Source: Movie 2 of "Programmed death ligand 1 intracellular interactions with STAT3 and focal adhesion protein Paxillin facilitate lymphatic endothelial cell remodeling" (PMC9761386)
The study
The authors work with SVEC4-10, a mouse endothelial cell line described as lymphatic, stably transduced with GFP-tagged PD-L1, either wild type or with three cytoplasmic residues changed (TSS to AAA, called Pdl1 CyMt). They scratch confluent monolayers and compare the cells with and without the cytokines IFN alpha and TNF alpha.

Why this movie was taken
It is one of a pair of vehicle-treated (no cytokine) scratch movies, Movies 1 and 2. From the order in the text, this one is probably the Pdl1 CyMt cells and Movie 1 the wild type, but no label confirms this. The monolayer was scratched with a pipette tip and put in medium with SiR-actin, a live probe for F-actin. Single panel, greyscale, Cy5 channel only: brighter means more F-actin probe signal. The dark vertical band is the scratch. 10x objective, one image every 10 min; no clock or scale bar is seen in the frames supplied.

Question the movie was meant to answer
Without added cytokine, how do the cells and their F-actin behave over time after scratching?

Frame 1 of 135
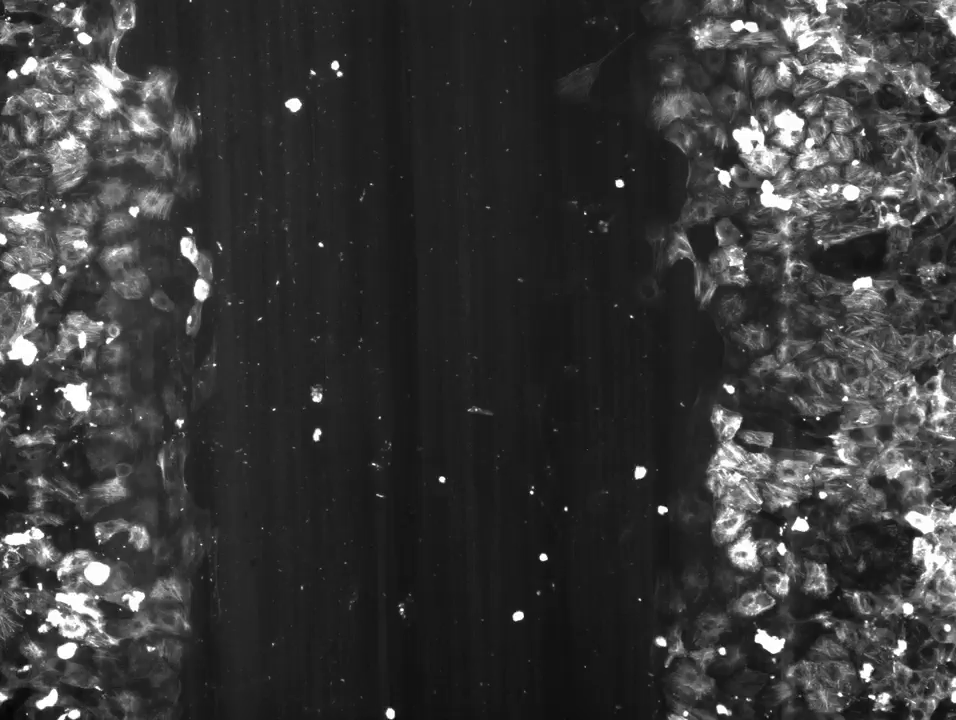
These endothelial cells normally form a flat sheet held together by junctions, with actin doing two jobs: bundled with myosin into stress fibres it pulls on junctions and matrix, and as a branched network it pushes lamellipodia forward. Scratching removes neighbours, so margin cells lose contact on one side. In other endothelial sheets they then polarise toward the gap and crawl, pulling followers along. The movie asks how the cells do this without cytokine, probably with PD-L1's cytoplasmic TSS motif mutated; PD-L1 itself is not imaged here.

The sheet is freshly opened and closure has barely begun, if at all. The left margin is fairly even, while the right is scalloped by more than a cell width, with concave, actin-lined bays between cells that still hold on, so its edge is probably under tension from the start. Between them lies a bare strip about ten cells wide, holding only scattered fragments and rounded bodies, probably dead or dislodged cells. Many cells behind the margin carry parallel stress fibres, so the sheet is adherent. One thin cell is already spread into the gap, either an early migrant or a scratch survivor. F-actin signal varies greatly between neighbours, and very dim cells lie in front of some bright ones; since SiR-actin must enter each cell, uneven or still incomplete loading could explain this as well as real actin differences.

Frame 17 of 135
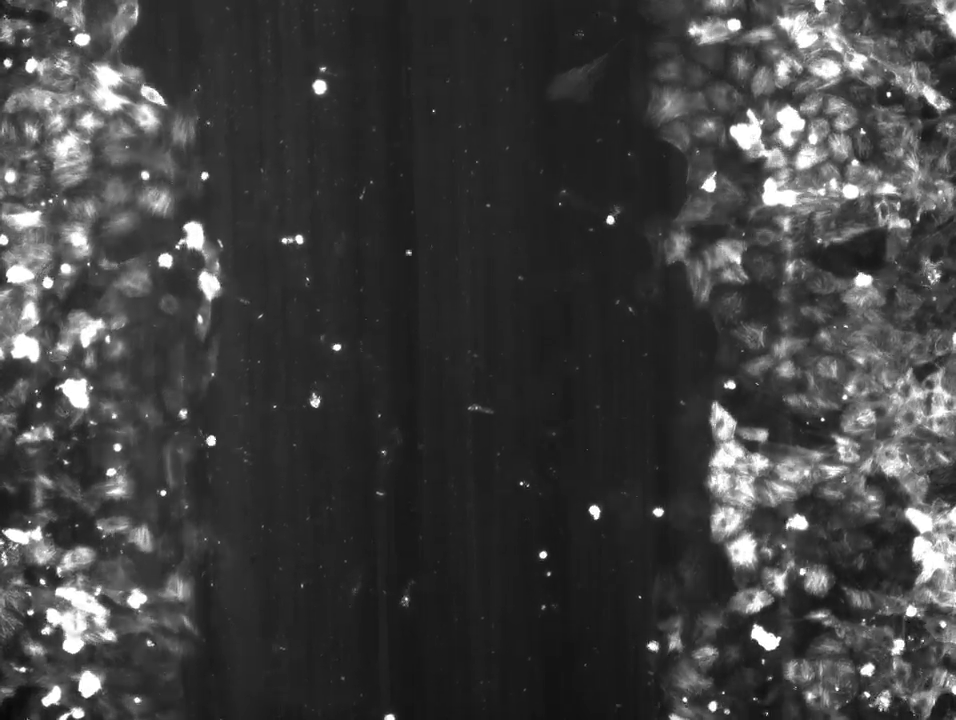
In just over two hours these cells rearrange locally but hardly advance as a sheet (the file repeats about one image in five, so these 17 frames hold 14 time points). Both margins stay close to their starting lines, so any coordinated migration is still in its lag phase; cells often need time after scratching to reorganise adhesions and polarise.

The sheet is dividing, however. Just inside the right margin, a cell beside a small hole rounds into an actin-rimmed sphere, forms two parts within about 50 minutes and flattens, after which dim spread cells take up part of the hole. Behind the left margin another cell rounds up with a thin retracting tail, then becomes two bodies joined by a bridge, leaving a dark gap around them. Rounding followed by a two-part stage fits mitosis and cytokinesis better than retraction under tension, although nuclei are not labelled. A spread cell at the upper left margin also contracts within about 10 minutes into a bright spindle, perhaps entering mitosis too.

The isolated cell shortens its thin tail toward the right sheet and edges its broad end slightly into the open space, as a polarised crawling cell would.

Stress fibres look less distinct, but immobile specks soften as well, so focus drift could explain this without actin disassembly.

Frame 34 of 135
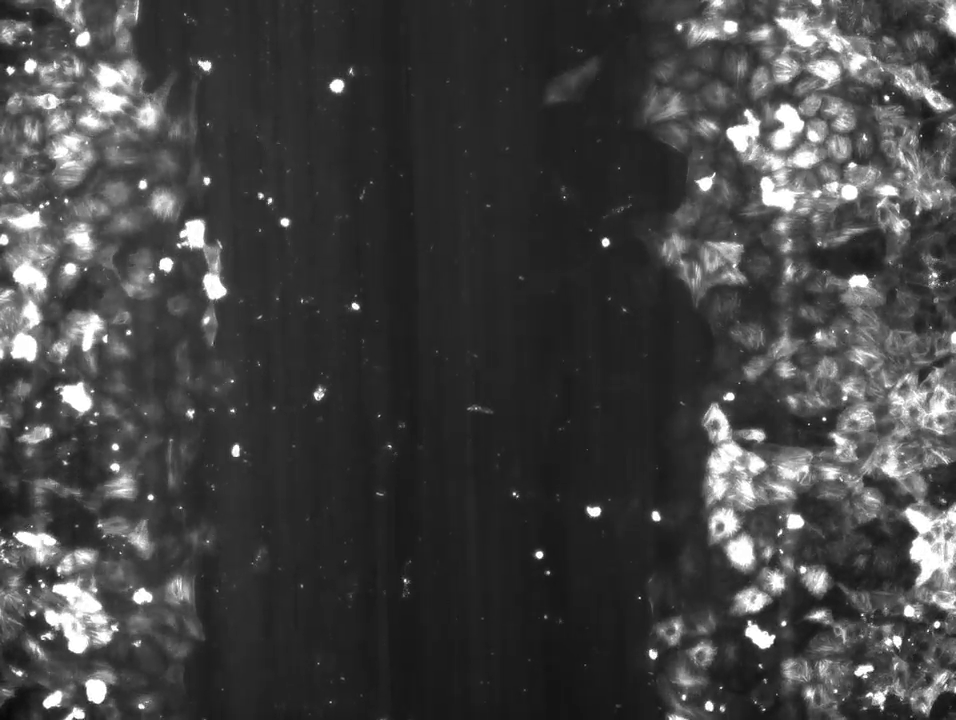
About four and a half hours in, these cells still put their activity into division, local repair and edge remodelling rather than collective advance, and the scratch is barely narrower. On the right, neighbours carrying stress fibres and dim, newly spread cells finish covering the small hole just inside the margin; the larger hole farther back shrinks by only about a tenth. Beside the small hole another cell rounds into a ring, turns irregular and flattens, probably dividing.

On the left, the two bodies that had been joined by a bridge separate and flatten on either side of the gap behind the margin, as re-adhering daughters would, and one of them extends around it. At the upper left margin, the bright spindle-shaped cell rounds up, then flattens abruptly into two pale patches with bright specks between them, so it probably divided as well; one patch sends a tapered protrusion into the gap. Other left-margin cells stretch along the wound edge instead of into it. The right margin pushes out a few points separated by concave arcs, probably adhesion sites with contractile actin pulling between them. The isolated cell keeps its polarised shape but hardly moves, so its broad end is not yet driving sustained crawling.

Stress fibres remain visible but no crisper than before, so focus loss and actin change cannot be separated.

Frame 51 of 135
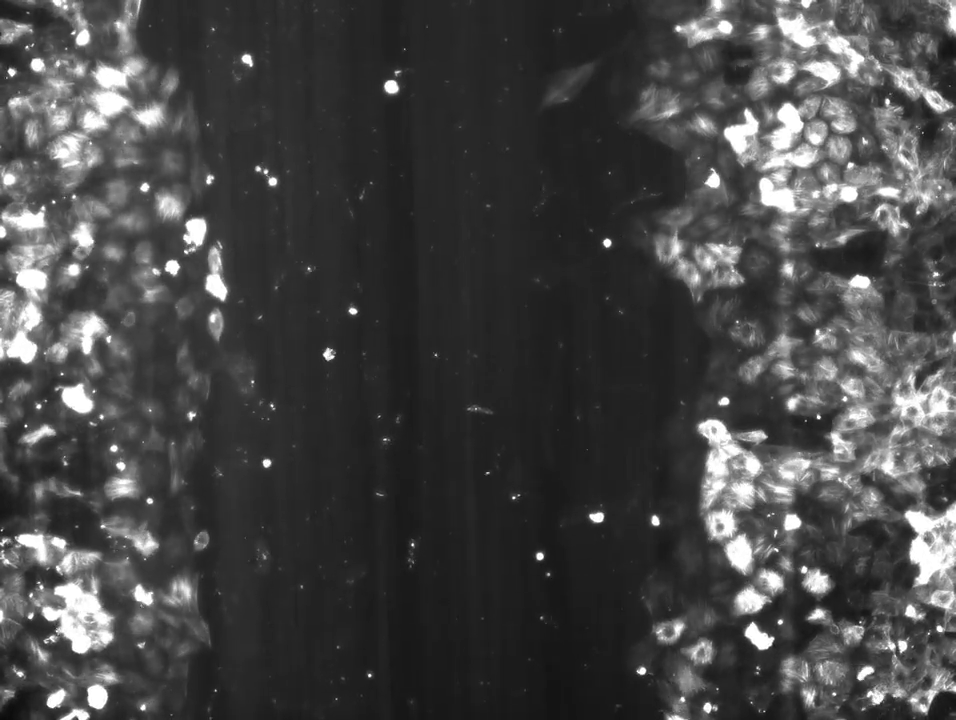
These cells are now starting to advance, by slow spreading of individual margin cells rather than sheet-wide migration; after nearly seven hours most of the scratch is still open. At the mid-left margin, a dim cell just in front of the sheet spreads farther into the gap as a broad, faint patch and becomes linked to the margin by a thin extension; its sparse actin gives less signal than stress fibres. Upper-left cells fill the notch beside the earlier tapered protrusion, and the smaller gap behind that margin is largely covered.

The upper right margin extends a pointed protrusion toward the isolated cell, which creeps only slightly. Concave arcs persist below it, consistent with contractile edges resisting forward spreading.

Rounding continues alongside repair. Within the upper right sheet a spread cell with stress fibres becomes an actin-rimmed sphere within about 10 minutes, stays round for most of an hour and then flattens into a short bar, leaving dark space around it. That timing fits mitosis reaching cytokinesis, though detachment or death is not excluded yet. At the lower left margin another cell abruptly rounds into a ring. Nearby cells keep a cobblestone pattern with actin at their borders, so local packing survives away from the wound.

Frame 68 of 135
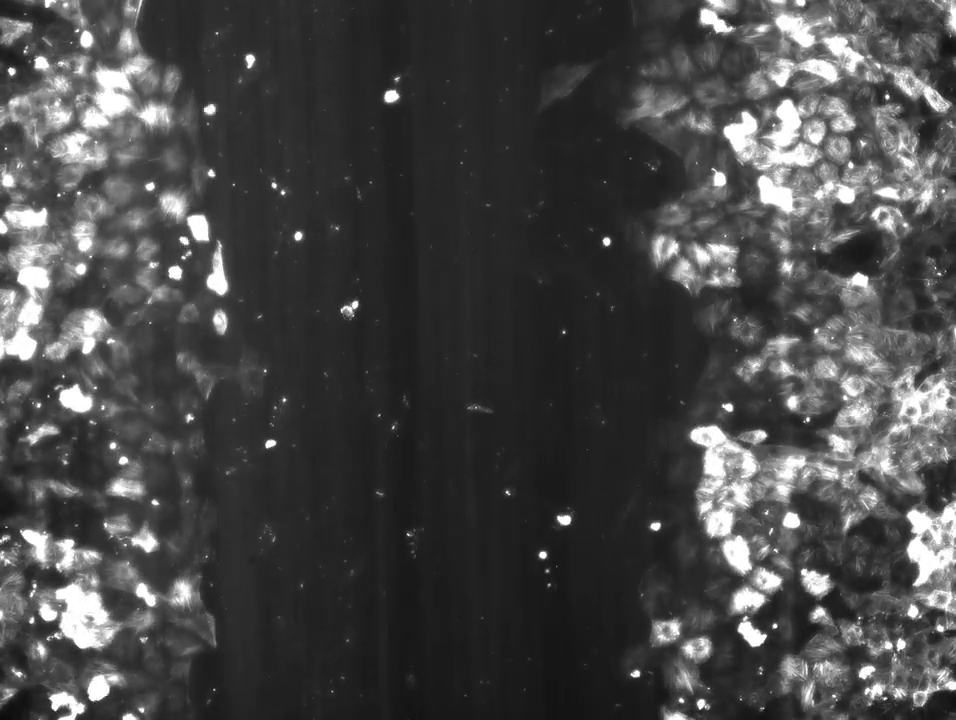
These cells keep advancing by slow spreading at scattered points, and after about nine hours the scratch is still mostly open. The dim mid-left cell, now showing a dark, nucleus-sized centre, sits in front of the margin with a strand back to it, and a sharper actin-lined concave edge forms beneath. It therefore looks like a separate tethered cell under tension rather than a lamellipodium of the sheet. Lower on the same margin, a cell spreads into a pointed triangle beside another arc.

On the right, the bright, actin-rich cluster edges forward slightly while staying connected, with very dim cells ahead of it; its frontmost bright cell changes from a ring to an elongated shape, probably as it spreads or polarises. The upper right margin keeps its point and arc, and the isolated cell barely moves.

Behind this margin, the space around the rounded cell is refilled by two dim cells lying side by side, each with its own dark centre. That fits division and re-spreading of daughters rather than loss of the cell. The cell that had rounded at the lower left margin breaks into specks and a dim patch, so its fate is unclear.

No leader cell pulls out a column of followers. Slow advance probably reflects protrusion balanced by junctional and cortical tension, though poor cell health or the actin probe could contribute: in HeLa wounds SiR-actin itself slowed cells enough to prevent closure (PMC12684325).

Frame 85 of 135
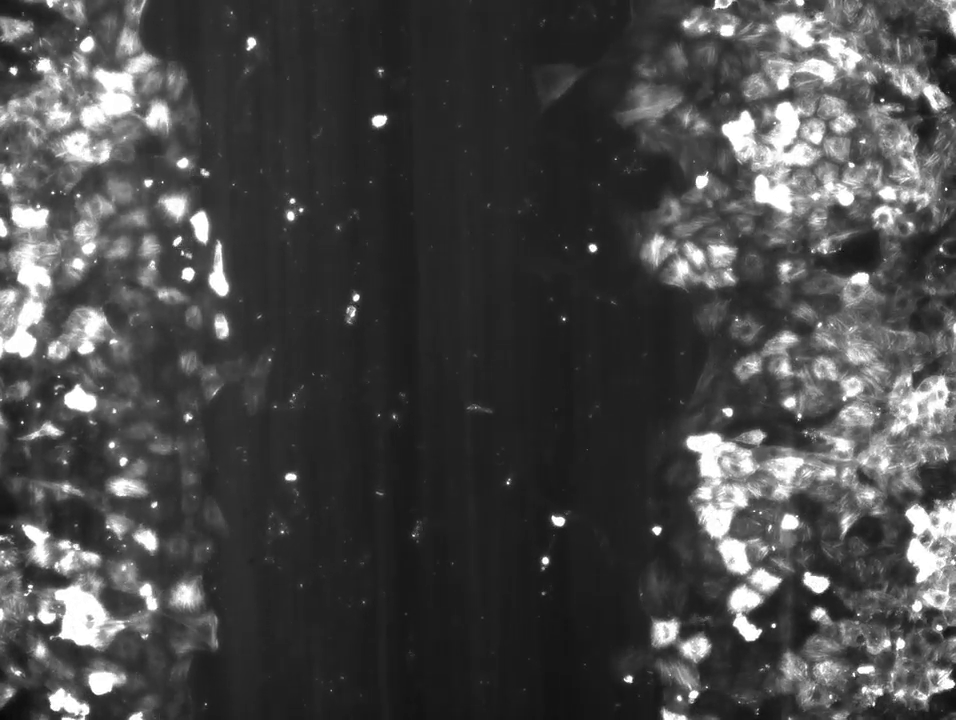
The margin cells keep spreading slowly and pulling on their edges, so after about 11 hours the scratch is still mostly open. At the mid-left margin, the dim tethered cell gains a second foot with an arched edge between, probably new adhesions bridged by contractile actin. Lower on that margin, the triangular cell becomes blunter and concave. A compact right-margin group with strong stress fibres shifts slightly forward together and loses its pointed corner, suggesting its junctions keep neighbours moving as a unit. Below it, dim cells align fine fibres along a concave edge.

The isolated cell turns from elongated to triangular by drawing in its rear while its front creeps only slightly, so it is remodelling its shape more than migrating.

Behind the right margin, two cells lose their stress fibres and become actin-rimmed rings. Each stays round for less than an hour and then breaks into two parts around bright actin, leaving dark space where it had been spread. That order and timing fit mitosis and cytokinesis better than extrusion, although the daughters are still dim and not fully re-spread.

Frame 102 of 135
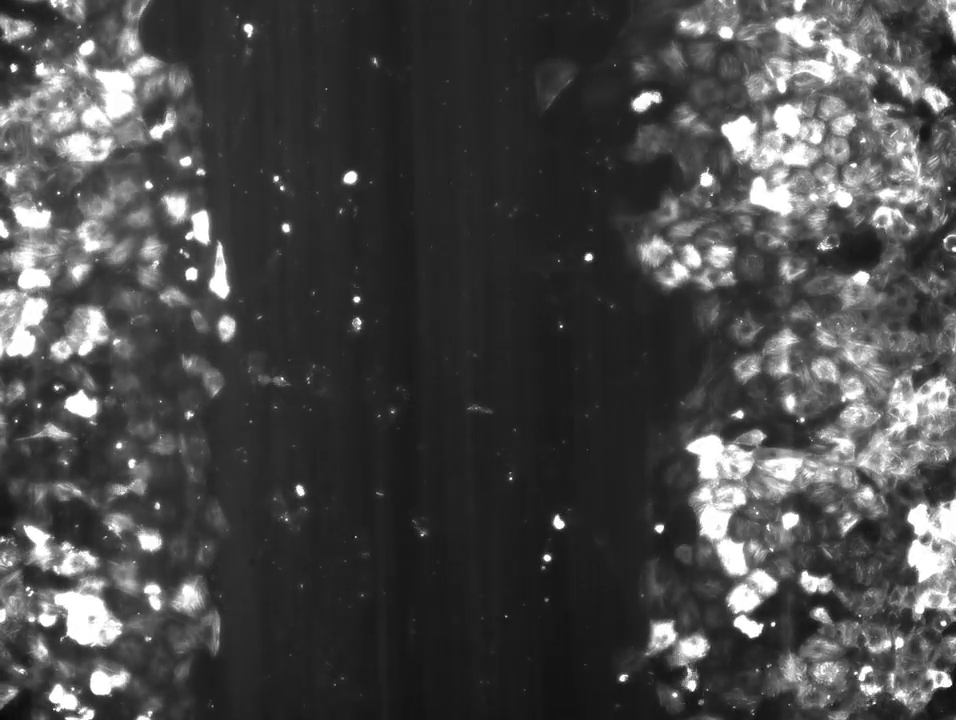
These cells spend this interval dividing rather than closing the wound: three cells at or ahead of the margins round up and become two-lobed, and the scratch gains almost no ground, staying mostly open after about 13.5 hours. At the upper right margin, a spread cell with clear stress fibres becomes a compact, actin-rich body within 10 minutes, rounds into a sphere for nearly an hour, then elongates and pinches into two lobes. An upper-left cell contracts with a thin fibre still attached to its neighbours, opens a gap behind it, and becomes two-lobed about 70 minutes later. Abrupt rounding followed by a two-lobed stage about an hour later fits mitosis and cytokinesis, with stress fibres giving way to a strong cortex.

The dim mid-left cell loses its link to the margin and follows a similar sequence in the gap: within 10 minutes it contracts to a small body, trails a thin thread, and after about an hour becomes two-lobed. Division is therefore as plausible as failed adhesion and death, even for a cell with little support from neighbours. The extension that had tied it to the sheet breaks up into a faint patch.

While round, these cells pull away from their neighbours and open temporary gaps at the margin. The isolated cell draws in its rear and rounds its broad edge without advancing.

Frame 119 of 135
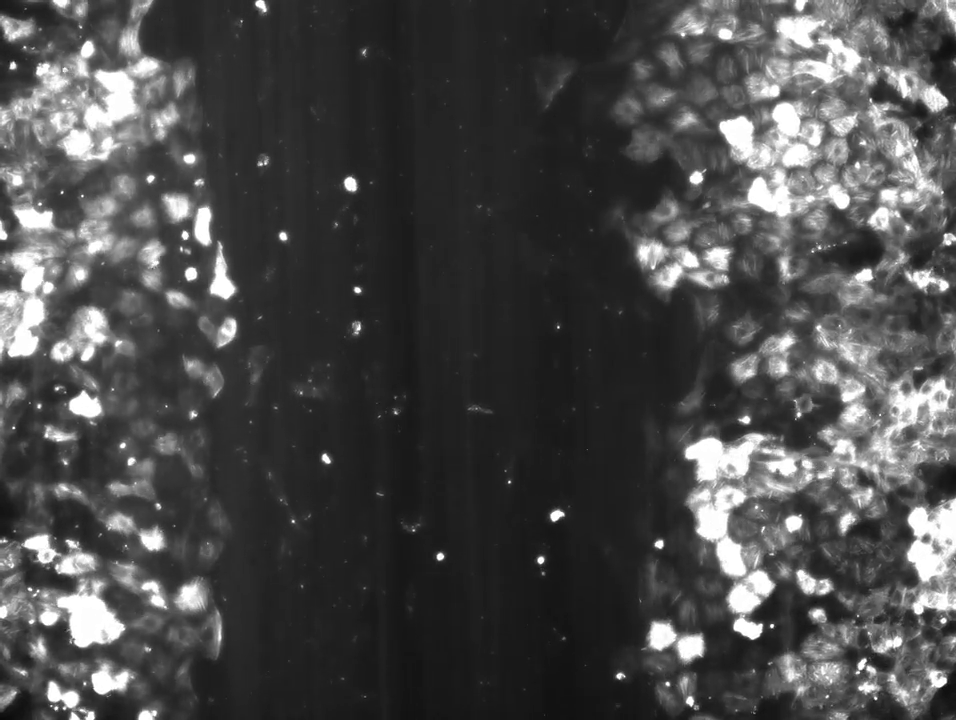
These cells complete several divisions and re-spread, filling the gaps that rounding had opened. At the upper right margin, the two-lobed body separates within about an hour into two distinct cells, each spreading with its own outline, and a small bright spot between them is probably a midbody remnant. Its strong cortical F-actin signal falls as the daughters flatten into the cobblestone layer. The two-lobed upper-left cell likewise becomes two adjoining cells and closes the space behind it. In the gap, the two lobes of the dim mid-left cell move apart and flatten into faint, poorly spread patches beside fragments, so if it divided its products re-adhere badly.

Late in this interval, a dim cell inside the right sheet draws in to an actin-rimmed ring with thin radial strands, probably retraction fibres, and opens a gap around itself; it too could be entering mitosis, or detaching. Farther back, neighbours narrow the large hole by about a quarter.

Daughter cells at the upper right place the edge slightly farther forward, but division and local repair do not drive closure. After almost 16 hours the scratch remains mostly open, margin cells stretch along concave edges, and the isolated cell narrows without travelling.

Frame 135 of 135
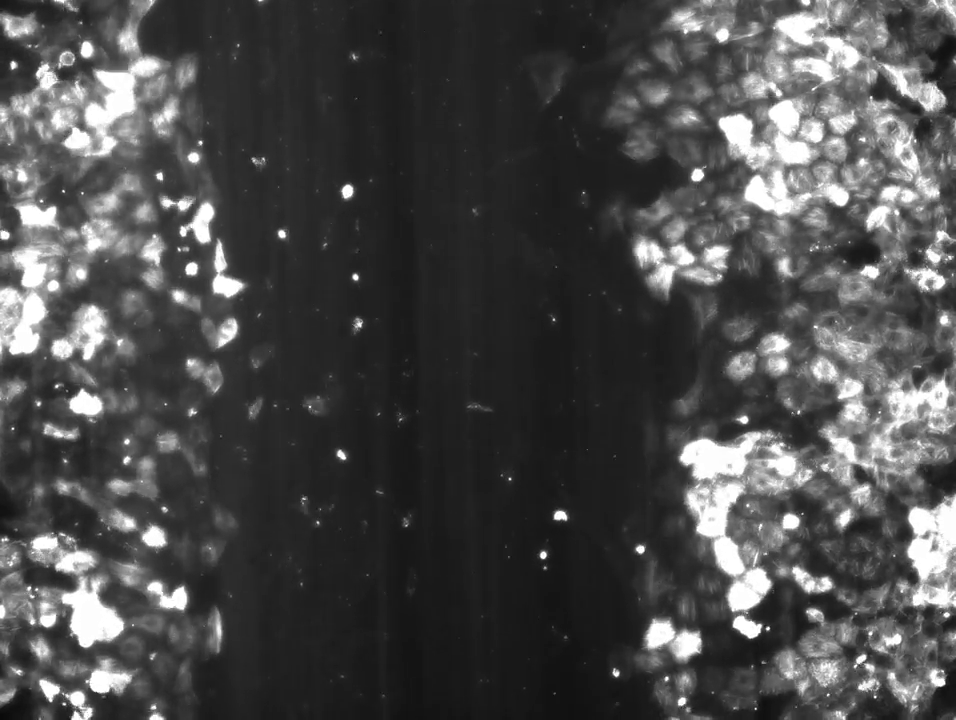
These cells end the movie as they spent most of it, dividing and remodelling locally while the scratch stays mostly open after about 18 hours. On the left side just behind the margin, a spread cell rounds into a ring, shortens to an oval body with a thin fibre, and after about 80 minutes pinches into two lobes joined by a narrow bridge, as in cytokinesis. Lower on that margin, a spread cell with clear stress fibres loses them within about 10 minutes, becomes an actin-rimmed ring, then a compact body that starts to change shape against its neighbour. That order fits mitotic entry, when cells replace stress fibres with a rounded cortex, but daughters are not resolved and detachment remains possible. Its rounding leaves a gap at the edge. Inside the right sheet, the ring-shaped cell shrinks and fades, and dim cells spread over its place.

In the gap, a faint, stretched cell or remnant thins in the middle and separates into two small bodies, while nearby faint pieces draw in. No rounding comes first, so this looks more like adhesion failure and fragmentation than division.

Upper right margin cells spread slightly, and the isolated cell barely creeps. Vehicle-treated cells thus keep dynamic F-actin and proliferate without effective closure; this movie alone cannot attribute that to PD-L1.

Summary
These endothelial cells form an adherent, contractile sheet: stress fibres pull on matrix and neighbours, while margin cells must push thin protrusions into the scratch to close it. The file repeats about one image in five, so its 135 frames hold 109 time points, or 18 hours. At 0 h the left margin was fairly even and the right scalloped; by 2.2 h both had hardly moved, although cells were already dividing and covering a small hole inside the sheet. From about 7 to 11 h scattered margin cells spread slowly, often with concave, actin-lined edges that suggest tension holding them back. By 13.5 h three cells at or ahead of the margins had rounded and become two-lobed, and the gap gained almost nothing. By 16 h the upper right and upper left ones had separated into pairs of re-spread cells, as after division. At 18 h the scratch was only about an eighth narrower. Most of the advance came from the right margin, about one cell width; the left moved much less. Many cells looked brighter and more compact, with less distinct stress fibres; probe loading and focus may contribute.

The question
Without added cytokine, these cells keep remodelling F-actin and keep dividing, but close the scratch poorly over about 18 hours. Frames 1, 34, 68, 102 and 135 show this clearly: the gap narrows modestly, by uneven local spreading, without leader cells drawing out columns of followers. More than ten cells round up, and in several the round body splits in two about 50 to 80 minutes later. Stress fibres give way to a bright cortex as a cell rounds, and the cortical signal falls as daughters flatten. Many other cells keep stress fibres.

The movie therefore answers the descriptive question partly. Margin behaviour is clear, but focus changes, saturated cells and probe uptake prevent firm conclusions about F-actin amount. In the other vehicle movie the margins approach each other somewhat farther, by roughly two to three cell widths against about one and a half here, across a scratch about half as wide. With one scratch each and no genotype label, that cannot show what the mutation does.

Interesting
1. Actin-bright clusters, especially at the lower right margin, stay bright throughout and appear to brighten. They could be related cells sharing a contractile state, or cells that retain more probe or are unhealthy. The persistence is fairly certain, the cause is not. Test with phalloidin, a genetic actin reporter, an efflux inhibitor, viability dye and PD-L1-GFP level.

2. The isolated cell keeps an asymmetric shape but its front creeps less than one cell width in 18 hours, about as far as the margin behind it. Shape polarity may be weakly coupled to traction, perhaps because scratching stripped matrix, or because SiR-actin, a jasplakinolide-based probe, slows turnover; at 500 nM it prevented HeLa wound closure (PMC12684325). The slow creep is clear; the explanations are guesses, and the dose here is not known to me. Compare recoated or barrier-made gaps, probe doses and traction force.

3. The sheet divides and fills its internal holes while the scratch stays open: the large hole on the right loses roughly two-thirds of its area, and temporary gaps around rounded cells refill within hours. Surrounding neighbours and intact matrix may favour small-gap repair. I am fairly sure of the contrast, though hole size alone could explain it. Make gaps of graded size on intact and scraped matrix, block division, and image nuclei, junctions and myosin.

